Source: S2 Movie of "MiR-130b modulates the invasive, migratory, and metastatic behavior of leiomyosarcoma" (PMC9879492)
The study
The authors raise or lower miR-130b, a small non-coding RNA, in human leiomyosarcoma (smooth muscle cancer) cell lines and test growth, shape, migration, invasion, tumour formation in mice and the genes it targets.

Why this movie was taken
It belongs to the loss-of-function part. One SK-LMS1 (LMS1) cell is shown, stably transduced with a lentiviral vector expressing a short hairpin antisense sequence against miR-130b (as-miR-130b) and GFP. The on-screen label "Z-130" most likely refers to this vector (ZIP-miR130b). The companion S1 Movie shows a cell with a non-target control shRNA. Cells were plated in glass-bottom dishes. Single panel, greyscale transmitted light with a relief-like look (the exact optics are not stated); no fluorescence is shown. One image every 7 min; the printed clock runs from 0 to 147 min (22 frames), although the methods say 2 h. No scale bar.

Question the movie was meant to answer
What shape does a cell with inhibited miR-130b have, does it move, and if so in what manner, compared with a control cell?

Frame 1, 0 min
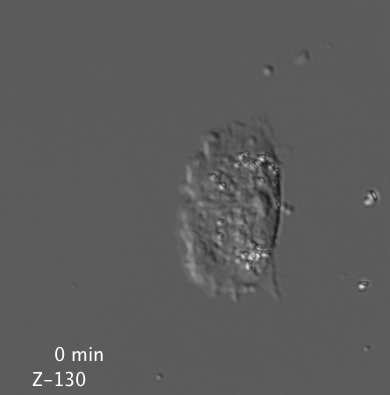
This leiomyosarcoma cell is already polarised, with a broad front and a taut rear, the layout of a cell crawling sideways to its long axis. A crawling cell normally pushes its front out by Arp2/3-driven actin polymerisation under Rac control, grips the dish through integrin adhesions, and pulls its rear in with Rho-driven actomyosin. miR-130b tunes such behaviour only indirectly, by repressing messenger RNAs. The antisense hairpin should free those targets, and the stable transduction means we see a long-adapted state rather than an acute response. The movie asks what shape and manner of movement result.

On one long side the cell spreads a thin, scalloped margin with thick ridges, probably lamellipodium and ruffles. The opposite side is a smooth, sharply defined edge, as expected of a contractile actomyosin cable under tension, and it ends in a thin tether at one corner, probably a retraction fibre. The nucleus appears to be the smooth oval lying against this edge, flanked at both ends by clusters of refractile granules, perhaps lipid droplets or lysosomes.

The shape resembles a fish keratocyte, a fast glider, but a single frame cannot show motion. If the polarity is functional, the ruffled side should lead; a spread, stationary cell remains possible.

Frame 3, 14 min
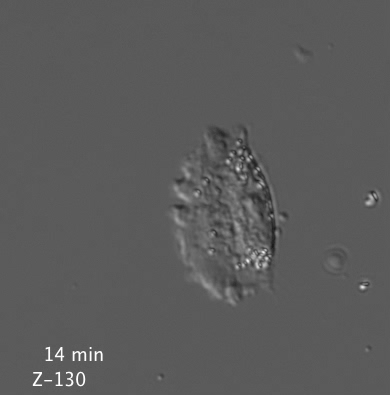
The cell is crawling with its ruffled side in front, which supports functional polarity over a merely spread, stationary cell. Measured against the debris fixed on the dish, the middle of the front advances by about a tenth of the cell's width and the middle of the smooth rear follows by less, so the movement is real but slow so far.

The rear does not come in evenly. Its upper part pulls in furthest, by about a fifth of the cell's width, leaving faint fibres at 7 min, and the whole edge becomes a smooth bow. Adhesions at that corner probably released under actomyosin tension. The tether at the opposite corner shortens and nearly disappears, probably as its last adhesions give way. The unequal retraction tilts the cell by about 10°, upper end toward the front.

At the front, the ridges become separate thick lobes by 14 min, suggesting local cycles of actin-driven protrusion and folding back rather than a keratocyte's even sheet. The probable nucleus stays by the rear, while the upper granules string out along it, probably crowded there by the retracting edge.

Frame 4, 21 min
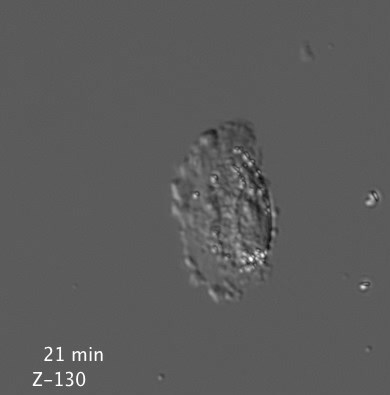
The cell puts little net effort into going forward in these 7 min and instead reshapes its margin. The middle of the front holds about the same position while the rear advances only slightly. The main gain is at the upper end, where the separate lobes and the notch between them give way to one rounded, thin sheet. Actin assembly has probably spread around this end, perhaps because the adhesions and contractile tension lost there earlier no longer restrain it.

The new sheet extends past the upper rear corner, so part of the margin that had just retracted now protrudes, leaving a shorter smooth, taut rear. The granules stay out of the sheet, as expected of an actin-filled lamella too thin for large organelles, and the upper cluster draws out into files beside the probable nucleus.

At the front, the thick lobes shrink to narrow ridges and the lower margin breaks into short ones, consistent with ruffles folding back. Front-rear polarity persists, but its boundary is flexible.

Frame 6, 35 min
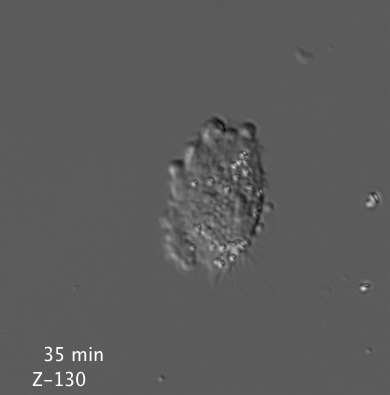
The cell loses its lower end and begins to swing round while still creeping sideways. Its thin lower sheet narrows by 28 min, then collapses by 35 min, shortening the cell by roughly a tenth. The lower rear comes in by about a quarter of the cell's width, carrying the lower granules forward, while the middle of the rear gains much less and the upper rear stays put or bulges slightly. This uneven withdrawal turns the long axis by about 15°, lower end toward the front. Fine fibres fan out from the vacated lower rear, probably retraction fibres still held by old adhesions, as expected if actomyosin pulls harder than most contacts there can resist.

Protrusion continues in separate patches: the lower front pushes out a new ruffled lobe, while the middle gains little. The upper sheet proves short-lived, giving way to several smooth, rounded knobs, and the taut rear reclaims its flank. The knobs could be thick, folded ruffles or blebs, where pressure lifts membrane off the cortex. Overall contraction would favour blebs, but these typically swell in about 30 s and retract in about 2 min (PMC4773234), too fast for this sampling to decide.

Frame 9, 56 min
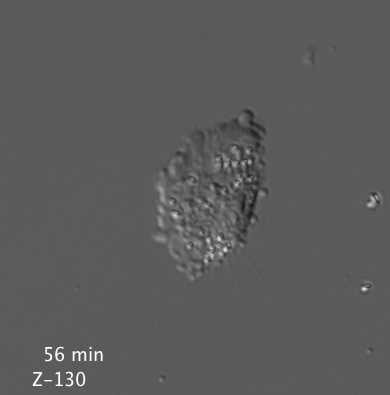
The cell recovers from the contraction within a single interval, regaining nearly all its lost length by 42 min and holding it to 56 min. Protrusion drives this at both ends. At the lower end, the gap between the ruffled lobe and the body fills by 42 min, and a tapered, knobby tip extends. At the upper end, the knobs merge, re-form and grow larger until 49 min, then largely give way to a thin margin with radial folds by 56 min, leaving one at the rear corner. This turnover shows that they are transient, but still fits either blebs or ruffles.

The front becomes a continuous, finely lobed margin and moves forward by about a tenth of the cell's width. The middle and lower rear follow by about as much, trailing longer retraction fibres, while the upper rear corner stays put or pushes slightly backward, so the long axis turns by roughly another 10°. The cell therefore creeps while spreading and pivoting. Several granules now lie near the front, so that region is probably thicker than the earlier organelle-free sheet.

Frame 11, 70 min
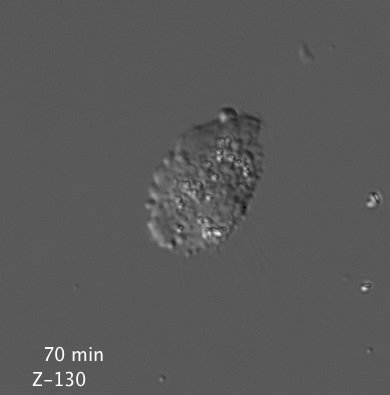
The cell goes on pivoting as it crawls, because its lower rear keeps coming forward while its upper rear corner stays nearly put. The lower front fills in by 63 min and consolidates into a broad, rounded lobe by 70 min, while the lower rear advances about twice as far as the front, by roughly a sixth of the cell's width. The tapered lower tip thins by 63 min and is gone by 70 min, so this latest extension probably lacked lasting adhesions. Withdrawal at this end, more than protrusion, leaves the cell shorter by just under a tenth and its long axis more oblique, now by roughly 30°.

Granules now sit farther behind the front, so a wider organelle-free margin, probably actin-filled lamella, has formed again. The upper front smooths out and edges forward.

The large knob at the upper rear corner vanishes by 63 min, and another round one stands farther along that end by 70 min. This turnover within one or two sampling intervals, with a smooth spherical shape, tips the balance toward blebs, although cortical actin would have to be imaged to confirm it.

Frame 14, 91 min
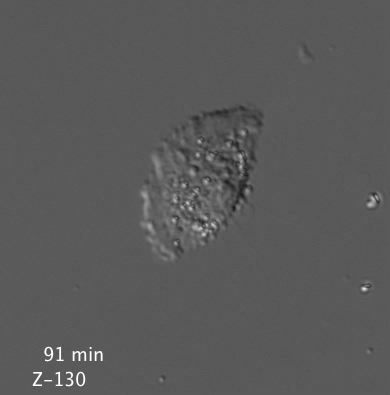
The cell re-spreads slightly along its long axis, by about a twentieth, and rebuilds a continuous front while it keeps creeping at an average pace. At 77 min a notch separates the lower lobe from the middle; by 84 min the margin has joined, and by 91 min it carries long ridges, probably ruffles on a lamellipodium. The front gains just under a tenth of the cell's width along most of its length, the upper front bulging outward, and the lower tip extends a little.

The lower rear follows by about as much and straightens, giving a half-moon shape with two pointed ends, as expected if a contractile rear is held at both corners. The upper rear corner still barely moves, but the pivot does not progress, probably because protrusion is now shared along the front.

The round knob at the upper end is gone by 77 min; another at the rear corner is gone by 84 min, leaving a thin sheet. This again fits short-lived blebs. Small beads on the rear behave differently: one was present on that edge from 0 to about 63 min, and one is seen from 84 to 91 min. Such lasting beads are more likely membrane remnants or attached particles than blebs. Granules spread through the body, some lining up along the rear.

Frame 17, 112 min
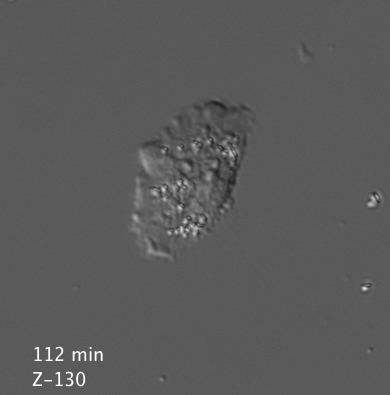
The cell now translates more as a whole, because its upper rear corner, nearly fixed for over half an hour, finally comes forward, mostly after 98 min. The front advances by about a tenth of the cell's width, and the upper rear by at least as much, while the lower tip hardly moves. This squares up the rear edge and ends the pivot, but the long axis of the whole cell keeps its tilt to within a few degrees. Adhesions at the upper corner have probably weakened under sustained rear contraction.

Protrusion stays patchy. The upper end bears a row of knobs at 98 min that largely gives way to a thin, folded margin by 105 min, again matching short-lived blebs or ruffles. By 112 min a notch separates a broad upper lobe from the lower front, and a sharp fold rises at the lower tip, probably a ruffle on poorly anchored lamellipodium.

Granules leave the lower tip by 98 min and gather in clusters around a granule-poor centre, probably the nuclear region, so the lower lamella is organelle-free again.

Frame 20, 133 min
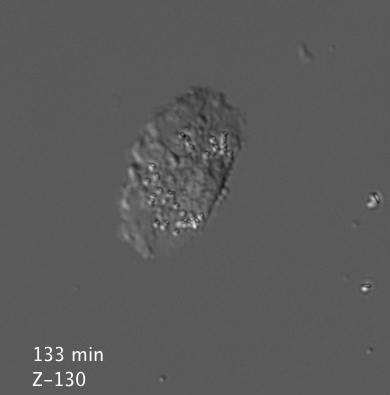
The cell keeps moving as a unit and rebuilds one front. From 112 to 133 min the front gains about a tenth of the cell's width, most at the upper end, and the rear follows by somewhat less, so protrusion and retraction are roughly matched.

The notch below the upper lobe disappears as the margin fills in. A thick lobe swells at the upper end at 119 min and gives way to a thin, folded sheet by 133 min, leaving a smoother oval outline. At the lower tip the earlier fold is replaced by ridges along the front, and the tip shifts forward, probably because poorly anchored lamellipodium is lost behind while actin assembly continues ahead.

The rear changes from bowed to straight and sharp by 133 min, as expected of renewed actomyosin tension, leaving a few small beads just outside, probably retraction remnants. Granules form an arc around the granule-poor, probably nuclear region beside this edge, recalling the layout at 0 min.

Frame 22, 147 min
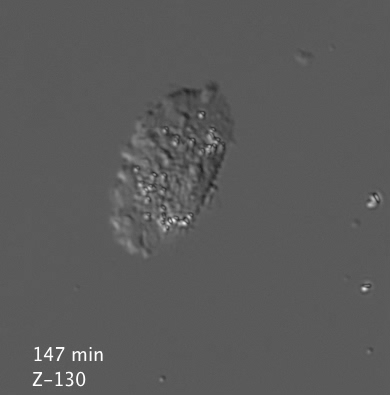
The cell keeps gliding sideways with its two sides coupled: front and rear each advance by about a tenth of the cell's width, while the lower tip lags. The front still moves by local bursts. At 140 min a thick lobe pushes from its middle beside a notch, and by 147 min the margin on either side has caught up, so the burst is largely kept as ground gained, probably because new adhesions hold it. A fold at the upper end at 140 min gives way to a small knob at the corner.

The rear loses its straight edge, bowing by 140 min and trailing short fibres by 147 min, as expected when adhesions resist and then release unevenly. One granule enters the upper sheet, so that sheet is probably thickening.

Over the whole movie, this cell keeps one polarity and crawls slowly but persistently, broadside on, with a restless, ruffling and possibly blebbing margin. Whether this reflects miR-130b inhibition requires the control and more cells.

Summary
This leiomyosarcoma cell crawls broadside on: one long side pushes out a thin, ruffled margin, presumably by actin polymerisation, while the opposite side is pulled in, presumably by actomyosin. It holds this polarity from 0 to 147 min and moves about three quarters of its width.

Its parts are only loosely coupled at first. The front reshapes more than it advances by 21 min, and the cell collapses its lower sheet by 35 min, leaving fine fibres where old contacts probably held. It regains its length by 42 min, but from 21 to 70 min its lower rear comes forward around a nearly fixed upper rear corner, turning the long axis by about 30°. By 70 min it is compact and oblique. It lengthens slightly by 91 min, and the stuck corner comes forward by 112 min. From 70 min on, front and rear advance by similar amounts. Throughout, short-lived lobes and knobs rework the margin, and refractile granules mostly stay behind it.

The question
The movie answers this partly. This antisense-treated cell is a broad oval to half-moon, about 1.6–1.8 times longer than wide, with a ruffled, knobby front along one long side and a smoother rear (0, 21 and 147 min). It does move: against debris fixed on the dish, both sides are clearly displaced between 0 and 147 min. The manner is slow, persistent, sideways crawling in local bursts, with contraction, re-spreading and a pivot (21–112 min), rather than a keratocyte's steady glide.

The control cell of S1 Movie (0–84 min) also leads with a ruffled side and pulls in a taut rear. It starts more drawn out, with a long arm that withdraws between 49 and 56 min, then is compact too. Its lamella is broad, flat and free of granules, its rear is concave, and it shows no comparable smooth round knobs. The clearest difference is therefore in the margin, not in whether the cell is polarised or moves. Speed in micrometres cannot be given without a scale bar, and one cell of each kind cannot show that miR-130b inhibition causes the difference.

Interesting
1. The cell turns its long axis by about 30° between 21 and 70 min, then keeps that tilt to within a few degrees. After 70 min it travels within about 10° of the perpendicular to the new axis, so it is still broadside. Uneven adhesion release may steer it, since one corner lagged until about 98 min. The turn is clear; the cause is a guess. Imaging paxillin and traction forces, or releasing one corner by laser, would test it.

2. Smooth round knobs appear and vanish at the upper end, as at 70 min. They could be blebs, suggesting high cortical tension or weak membrane–cortex attachment, or folded ruffles. Other migrating cells combine blebs with lamellipodia at one leading edge (PMC4773234), and some cancer cells switch between the two (PMC3989058), so this cell may use a mixed mode. I favour blebs moderately. Imaging membrane and F-actin every few seconds, with and without blebbistatin, would decide, and counting knobs in many control and antisense cells would show whether miR-130b matters.

3. Granules begin in two clusters flanking the probable nucleus, spread through the body by 70 min, and form an arc beside it by 147 min. Cell thickness or microtubule transport could place them. The rearrangement is clear, their identity unknown. Lipid-droplet and lysosome dyes, a nuclear stain and nocodazole would help.

